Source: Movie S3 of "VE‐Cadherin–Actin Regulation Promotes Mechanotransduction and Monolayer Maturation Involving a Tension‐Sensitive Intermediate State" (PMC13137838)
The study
The authors grow human umbilical vein endothelial cells (HUVECs) as monolayers and examine how cell junctions, the actin cytoskeleton and integrins behave as the layer matures and when it is exposed to fluid shear stress. They also test the role of actomyosin tension.

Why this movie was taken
To test what lowering actomyosin tension does to actin, using the ROCK inhibitor Y27632. Sub-confluent HUVECs (8 × 10⁴ cells/cm²) express LifeAct-mCherry, which labels actin filaments (shown in white). Left panel: control condition. Right panel: 10 µM Y27632. Live fluorescence imaging; the methods give spinning-disk confocal, one image every 10–20 s. Each panel has its own clock (mm:ss): both start at 00:00, and in the last frame left reads 38:00 and right 35:00. Whether the panels play together or in turn, and whether they show the same field, is not stated. Yellow arrowheads are added by the authors. Scale bars 20 µm.

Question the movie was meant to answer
Does ROCK inhibition change how actin is organised inside the cells and at their borders, and if so where and when, compared with control?

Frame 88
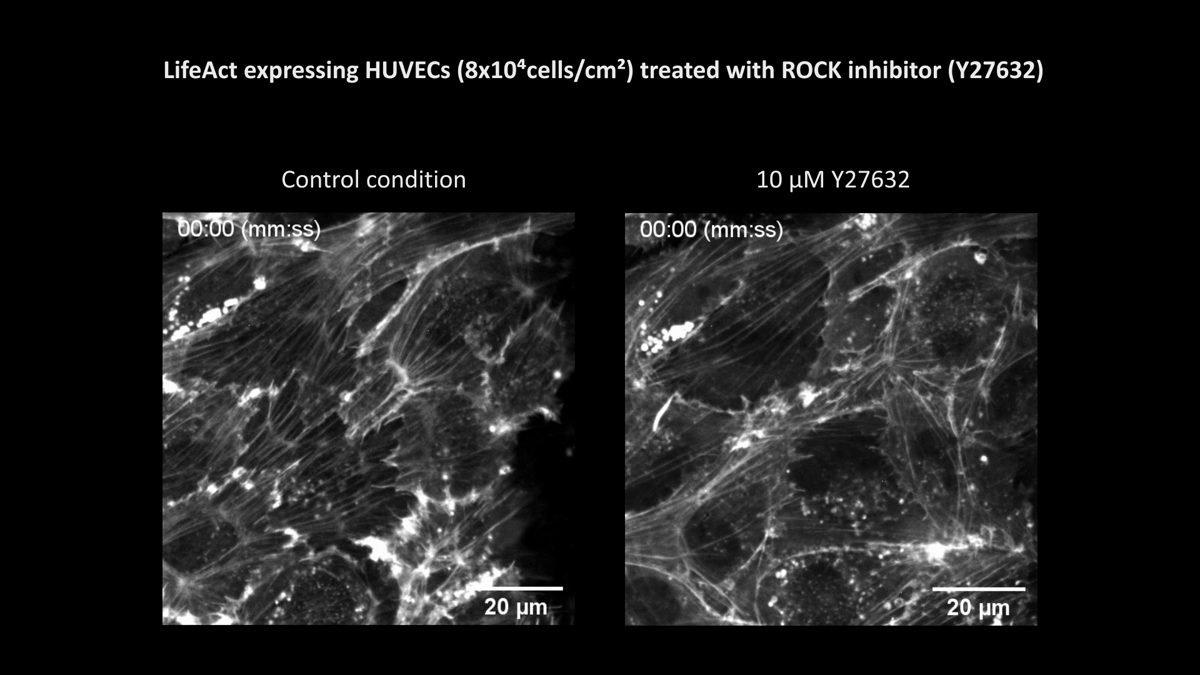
These endothelial cells are carrying tension through actomyosin, the machinery the experiment is about to weaken. In HUVECs generally, RhoA activates ROCK, which keeps myosin II light chain phosphorylated, both directly and by inhibiting myosin phosphatase, and stabilises filaments through LIM kinase and cofilin. Myosin II then pulls on stress fibres anchored at integrin adhesions and, at borders, on actin coupled to VE-cadherin through catenins. Y27632 blocks ROCK, so the test is which actin structures need that pull and what replaces them.

In control, the cells hold dense, parallel stress fibres, and many borders are jagged, with short actin spikes, as expected of immature junctions under perpendicular pull. The dark area along one edge is either open substrate, fitting sub-confluence, or cells without LifeAct.

In the Y27632 panel, the cells still have long stress fibres, some converging on a star-shaped node, plus thick bundles along several borders. ROCK inhibition has therefore not yet dismantled the network, probably because this clock starts near drug addition, though that timing is not stated. A similar cluster of bright, probably vesicular bodies in both panels hints at one field filmed before and after drug. LifeAct reports filaments, not force, so tension is inferred from architecture.

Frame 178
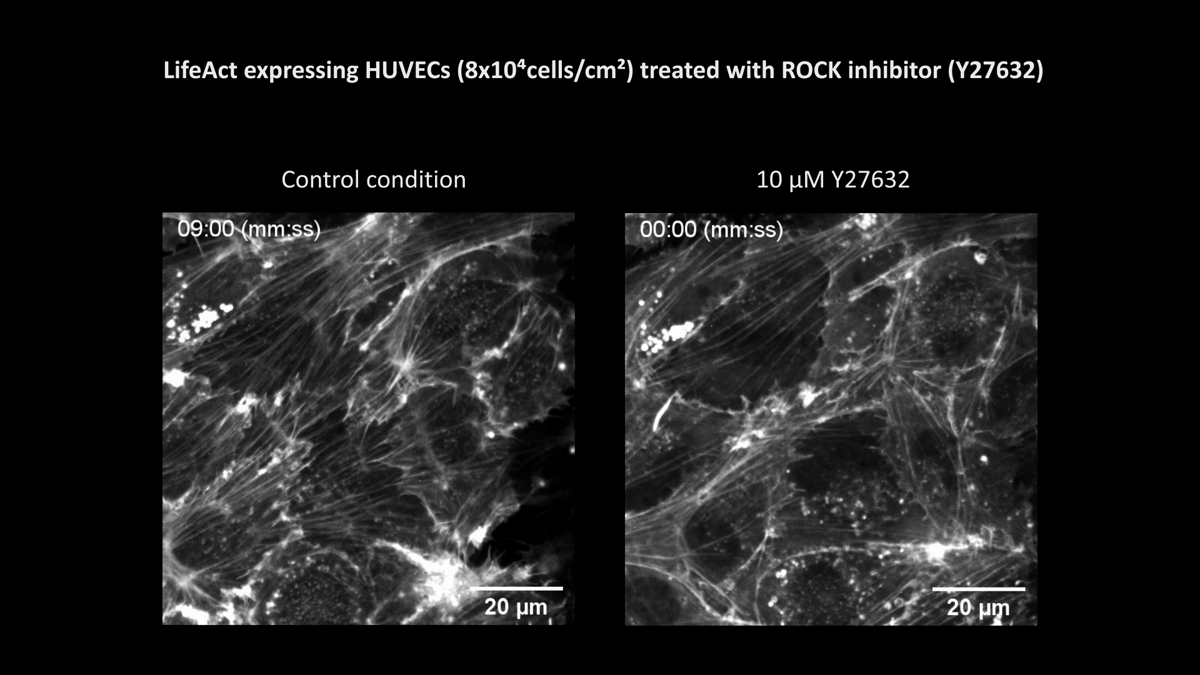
With ROCK active, the control cells keep their contractile network while constantly remodelling it. Over nine minutes the parallel stress fibres persist, yet the borders between cells shift and stay jagged. At the lower-left corner of the rounded upper-right cell, fibres that already converged at 00:00 tighten into a star-shaped node by about 07:00 to 09:00, probably because myosin draws filaments toward a shared anchor.

The actin-rich cell beside the dark area changes most. Its broad bright meshwork condenses within about two minutes, and as its thin outer sheet withdraws, the dark area beside it grows by about 30% by 03:00 and stays wide to 06:00. Thin spikes line the edge, its actin packs into one dense focus by 09:00, and the dark area is by then back near its starting size, so the retreat is being reversed. Contraction breaking a weak contact would explain the opening, though ordinary edge retraction would too. The spikes favour open substrate there, but do not exclude unlabelled cells.

The Y27632 clock has not moved, so the panels play in turn. The control node now resembles the treated panel's starting node, strengthening the same-field idea.

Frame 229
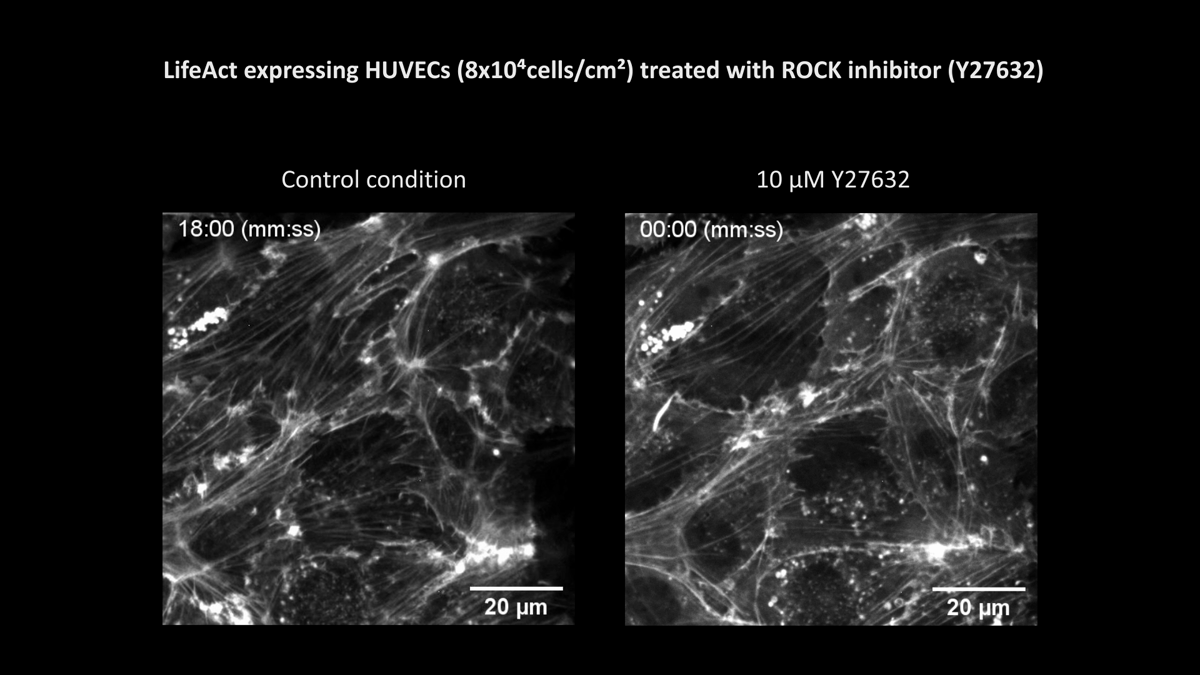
With ROCK still active, the control cells reorganise a jagged border into a more continuous actin cable. Until 17:00, the fringed edge below the star-shaped node and the fibre ends of the neighbouring cell lie apart. By 18:00 the fringe is largely gone and a bundle runs from the lower-left fibres almost to the node. The whole field changes at this step about as much as it usually does in three minutes, so recording was probably interrupted here and the speed of the rearrangement cannot be read from the clock. Edge retraction and overlap loss, with myosin aligning filaments along the contact, would probably produce the cable, although junction proteins are not labelled. Border bundling therefore does not by itself indicate ROCK inhibition.

The cell beside the dark area reverses its earlier condensation: its dense focus loosens into a ruffled meshwork by 12:00, the gap narrows, and the actin then draws out into a band. Re-spreading fits this better than lasting contact failure.

The control cable, node and clustered bodies now closely match the Y27632 panel, still paused at 00:00, strongly supporting one field filmed sequentially.

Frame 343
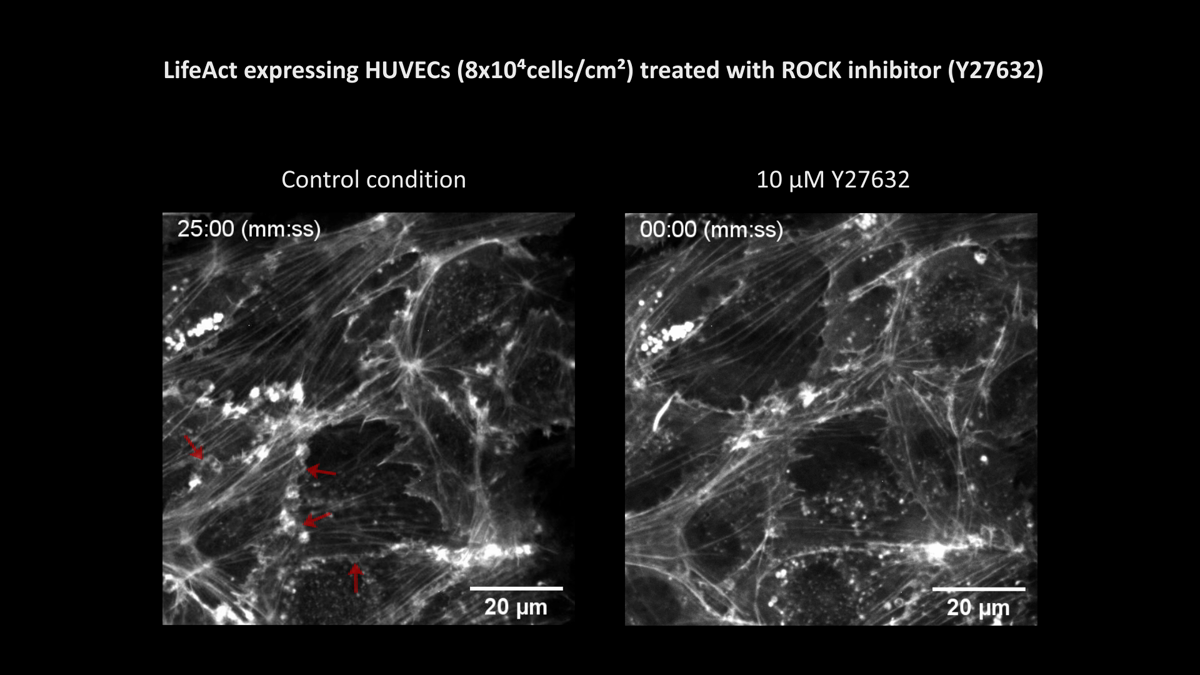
With ROCK still active, the control cells form short-lived, actin-rich protrusions at their borders while keeping their stress fibres. Along the left border of the central cell, actin that is patchy at 21:00 forms a dense ruffled patch by 24:00, then a chain of rounded bodies within the next minute, which two of the authors' arrows mark. Similar bodies cluster above the border cable. In other HUVEC studies, Arp2/3 drives such brief lamellipodia where VE-cadherin thins, and they help renew junctions. Their rounded, partly hollow outlines also fit contractile blebs, and neither VE-cadherin nor Arp2/3 is labelled here. The lower arrow marks a thinner, dotted border instead.

Tension-bearing architecture probably coexists with this turnover: the cable now joins the star-shaped node, a bundle has formed down the border to its right, and the central cell's opposite edge becomes more scalloped. The cell by the dark area compacts its actin into a narrow band. The Y27632 clock remains paused, so none of this shows a drug effect.

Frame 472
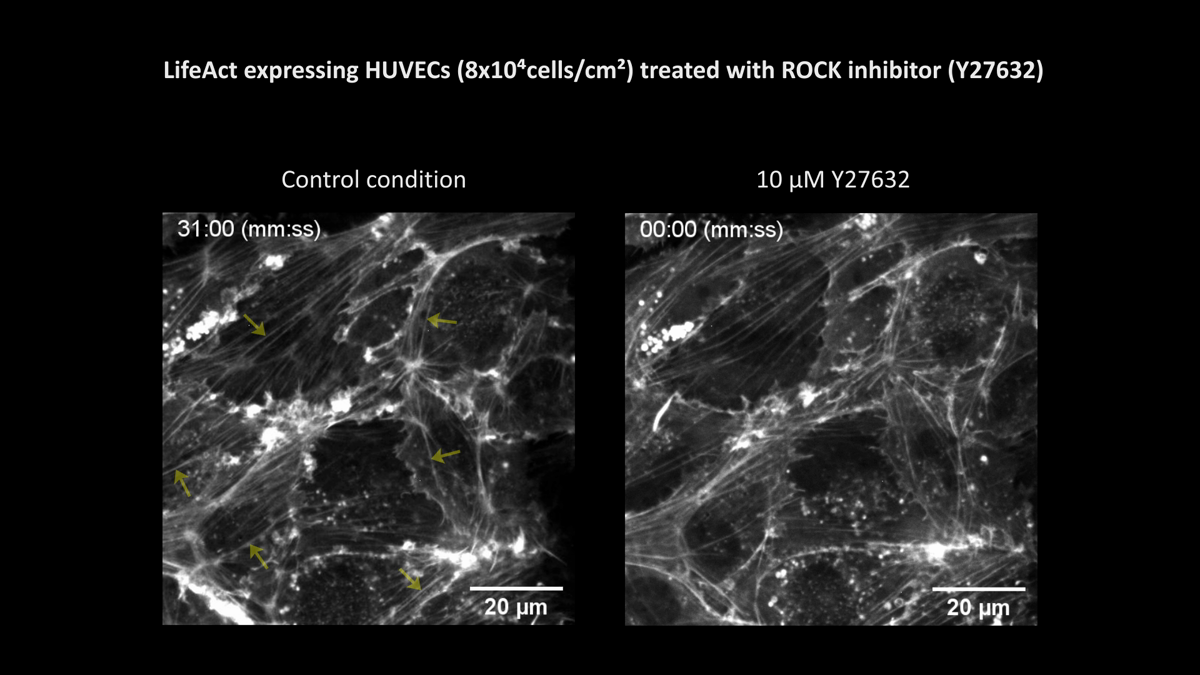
With ROCK active, the control cells keep two actin systems with very different lifetimes. The rounded bodies on the central cell's left border change from minute to minute: at 26:00 mainly a lower patch remains, the border fills again with a chain of bodies by 28:00, and it then collapses to a thin, dotted line by 30:00, with a small new patch higher up at 31:00. One contact can thus flare in successive rounds over about five minutes. Other protrusions flare elsewhere, in clusters at the left of the border cable that spread along it by 31:00. Such turnover fits either small lamellipodia or blebs, so it does not settle which they are.

The structures now marked by the authors' arrows are probably the long stress fibres and bundles. These persist, including parallel fibres across cell bodies and the bundle rising from the star-shaped node, as expected where myosin tension and adhesion anchors stabilise filaments. Local borders still reshape: the central cell's opposite edge becomes less deeply scalloped. This persistent network is the baseline for judging Y27632, whose panel remains paused.

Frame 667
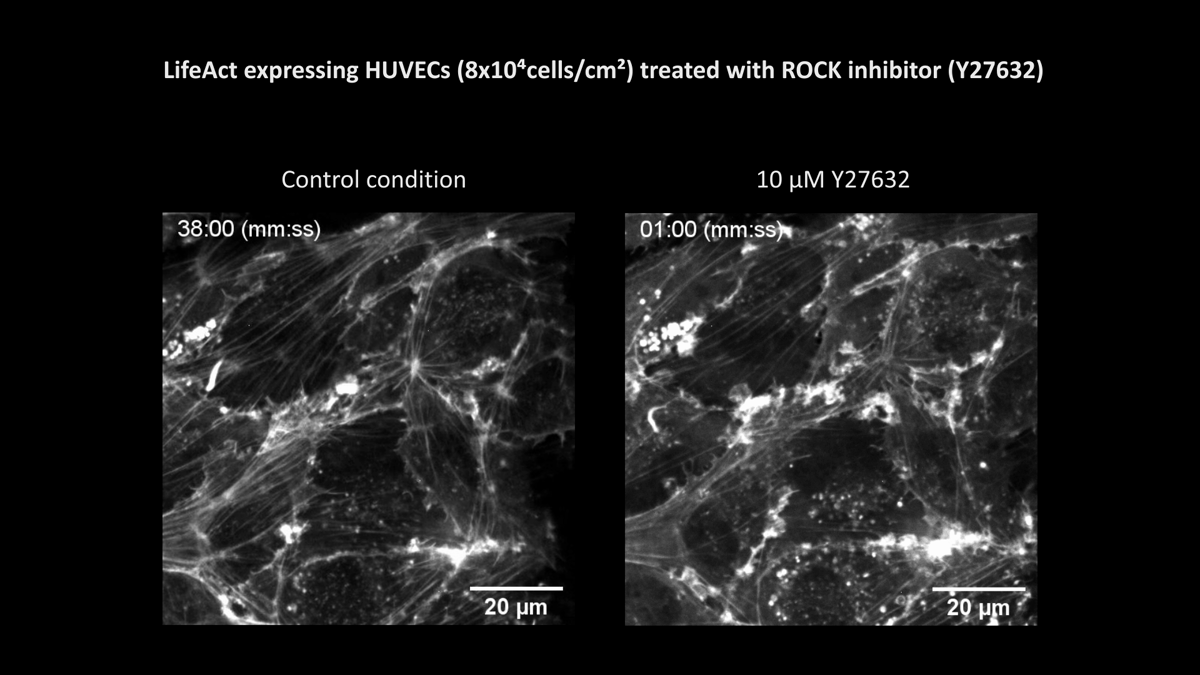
With ROCK inhibited, the cells rapidly send out actin-rich protrusions along many borders at once. Within the first minute on the Y27632 clock, ruffled and partly ring-shaped actin appears along the border cable, below the star-shaped node, down the central cell's left border and on several contacts above. The actin-dense share of the field jumps from 5.0% to 8.6%, beyond anything in control, where it stayed at 3.6 to 7.3%. In control, the node and long fibres persist to 38:00 while protrusions stay local, with one patch on the cable flaring at 34:00 and loosening into a meshwork.

Most long fibres survive, but the node and the fan beneath it already look weaker, and the share of cell-body area with clearly aligned actin has dropped from 42% to 34%. Protrusion and fibre loss therefore both begin within this minute, too close to order at one image per minute, although protrusion is the more obvious change. Falling myosin tension and relief of ROCK's restraint on Rac probably permit Arp2/3-driven lamellipodia. Blebs usually need ROCK-driven contraction, so lamellipodia now fit better here. A disturbance from adding the drug remains possible. A bright rod-like body seen late in control and at Y27632 00:00 further supports one field filmed sequentially.

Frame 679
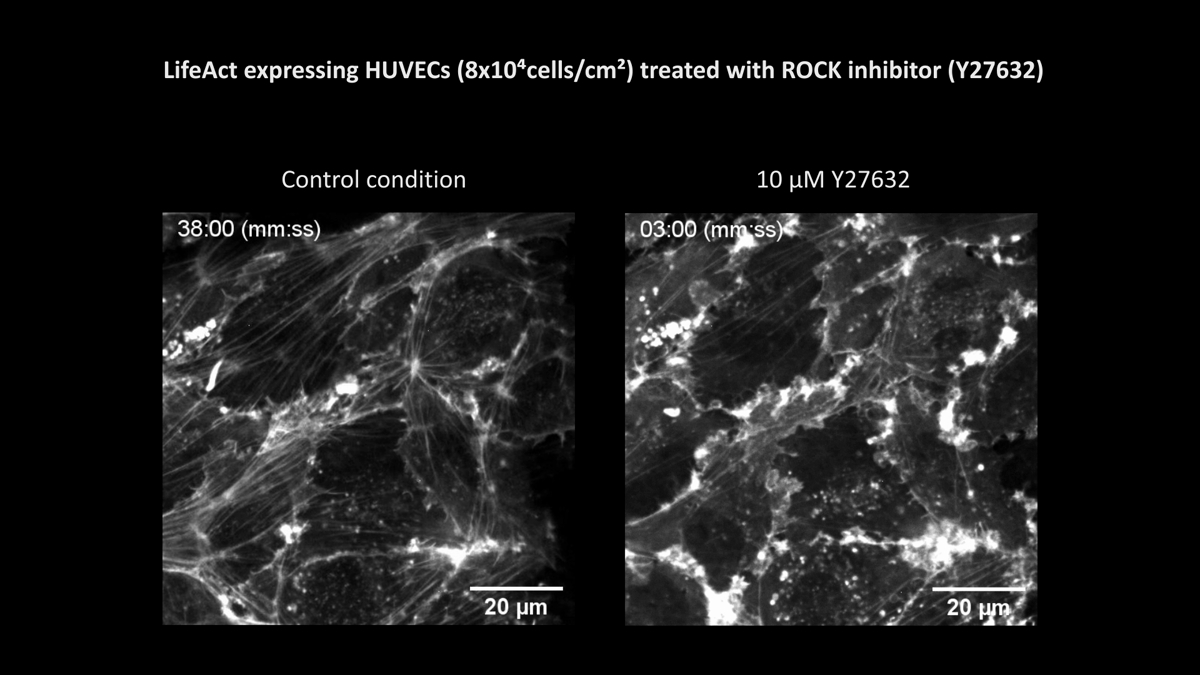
With ROCK inhibited, the cells are now losing their tension-bearing fibres while border protrusion continues. Between 01:00 and 03:00, the star-shaped node loses its focus, the fan beneath it fades, and the parallel fibres in neighbouring cell bodies thin, so that clearly aligned actin falls from 34% to 24% of the cell-body area. Myosin phosphatase, freed from ROCK's restraint, probably dephosphorylates myosin light chain within minutes, so the bundles lose the pull that stabilises them. In other HUVEC work, the same dose removed phosphorylated myosin light chain by one hour (PMC5738342). A focus shift could exaggerate the fading, but not the remodelling of the borders. Loss is uneven, with some fibres remaining in the upper-left cell and near the lower-right corner.

The former border cable spreads into a broad, lobed actin band. On the central cell's left border, a dense patch at 02:00 opens into thin-rimmed lobes by 03:00, while large accumulations grow at the lower-left contacts and at the lower-right junction. At the layer's edge beyond the central cell's right-hand neighbour, a dark area becomes sharply bounded and its visible part grows from about 20 to 65 µm², so a thin sheet there has probably withdrawn even as other borders protrude. Elsewhere the changes suit spreading lamellipodia. Actin released from fibres may help feed them, but LifeAct cannot trace that transfer.

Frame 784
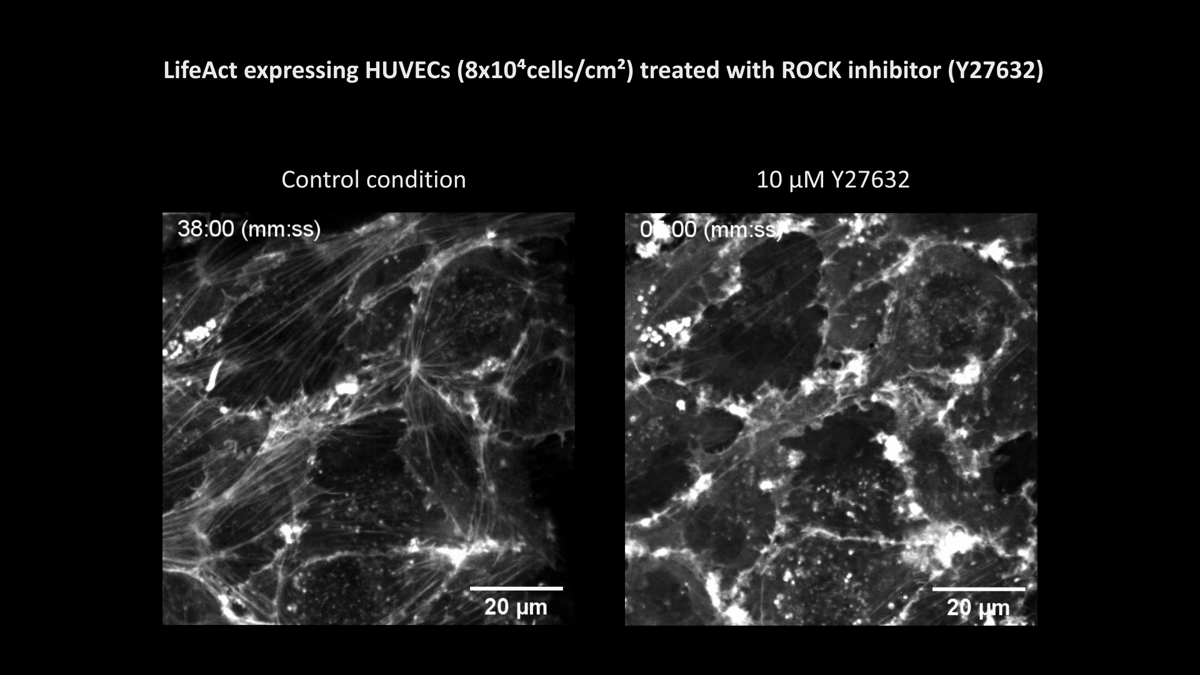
With ROCK inhibited, the cells have moved from an initial burst of protrusion to a weakly bundled state in which border actin keeps turning over. The authors' arrows at 03:00 mark protrusions on nearly every contact, far more widespread than in control. By 05:00, many have been replaced. The lobed patch on the central cell's left border has shrunk to small foci, and the rounded sheet at the upper-left contact has gone. New dense actin has built up to the right of the former node and along the central cell's right border.

The node itself is no longer recognisable, and most fibres are faint, with remnants in the diagonal band; clearly aligned actin now covers only about 15% of the cell-body area, down from 24% at 03:00. This supports continuing loss of myosin-stabilised bundles, although incomplete inhibition or ROCK-independent fibres could explain the survivors. Neighbours now outline the dim upper-left cell with smoother, rounded edges, probably because their lamellipodia are spreading over or under it with little opposing tension. Overlap cannot be confirmed without a junction marker.

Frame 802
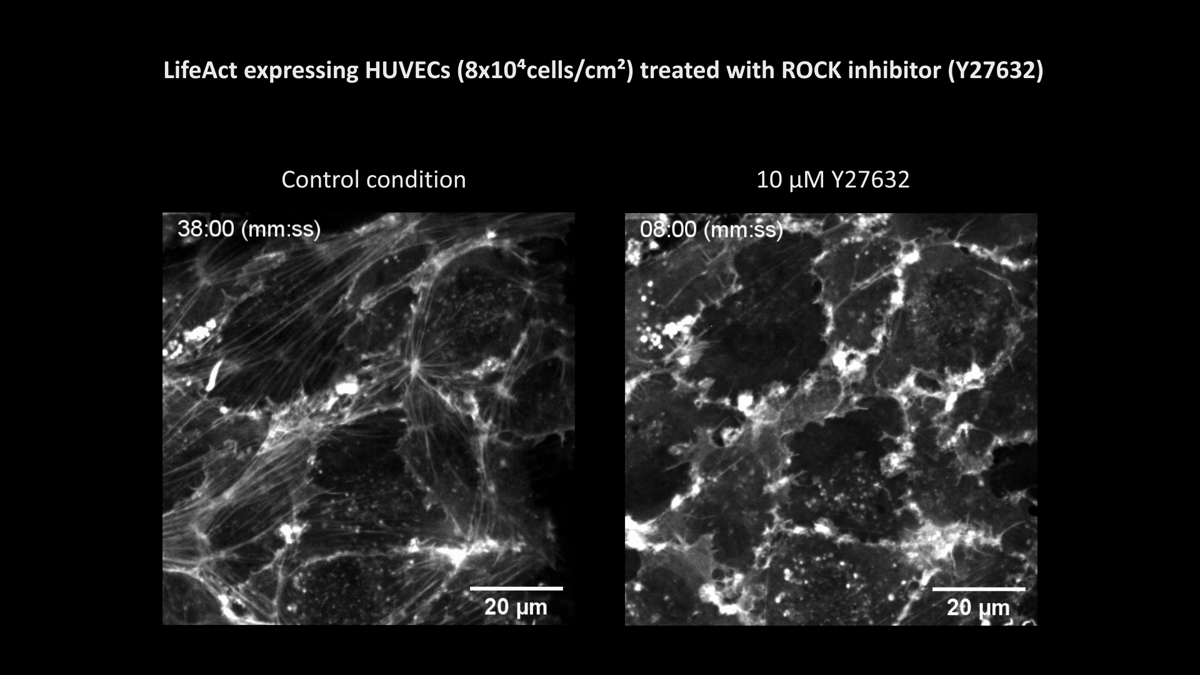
With ROCK still inhibited, the cells keep cycling protrusions at their borders, and actin increasingly outlines the contacts as a net rather than crossing the cell bodies. Many protrusions change completely within a minute or two, the shortest time that one image per minute can show. The dense patch on the central cell's right border disperses by 06:00, leaves thin spikes at 07:00 and ruffles again by 08:00, while a patch low on its left border at 06:00 breaks into a spiky string of foci. Spikes left after a sheet withdraws are probably retraction fibres or filopodia, so retraction still occurs with ROCK blocked, perhaps through depolymerisation or residual myosin activity.

The contact left of the upper-right rounded cell instead gains actin overall, with a dip at 07:00, and becomes an almost continuous line by 08:00. Without a VE-cadherin label, this could be junction renewal or simply stacked ruffles. Remnant fibres in the diagonal band give way to a ruffled sheet, although a few straight fibres persist in the upper cells. The dim cell's smoother outline was temporary: its edge is now finely scalloped.

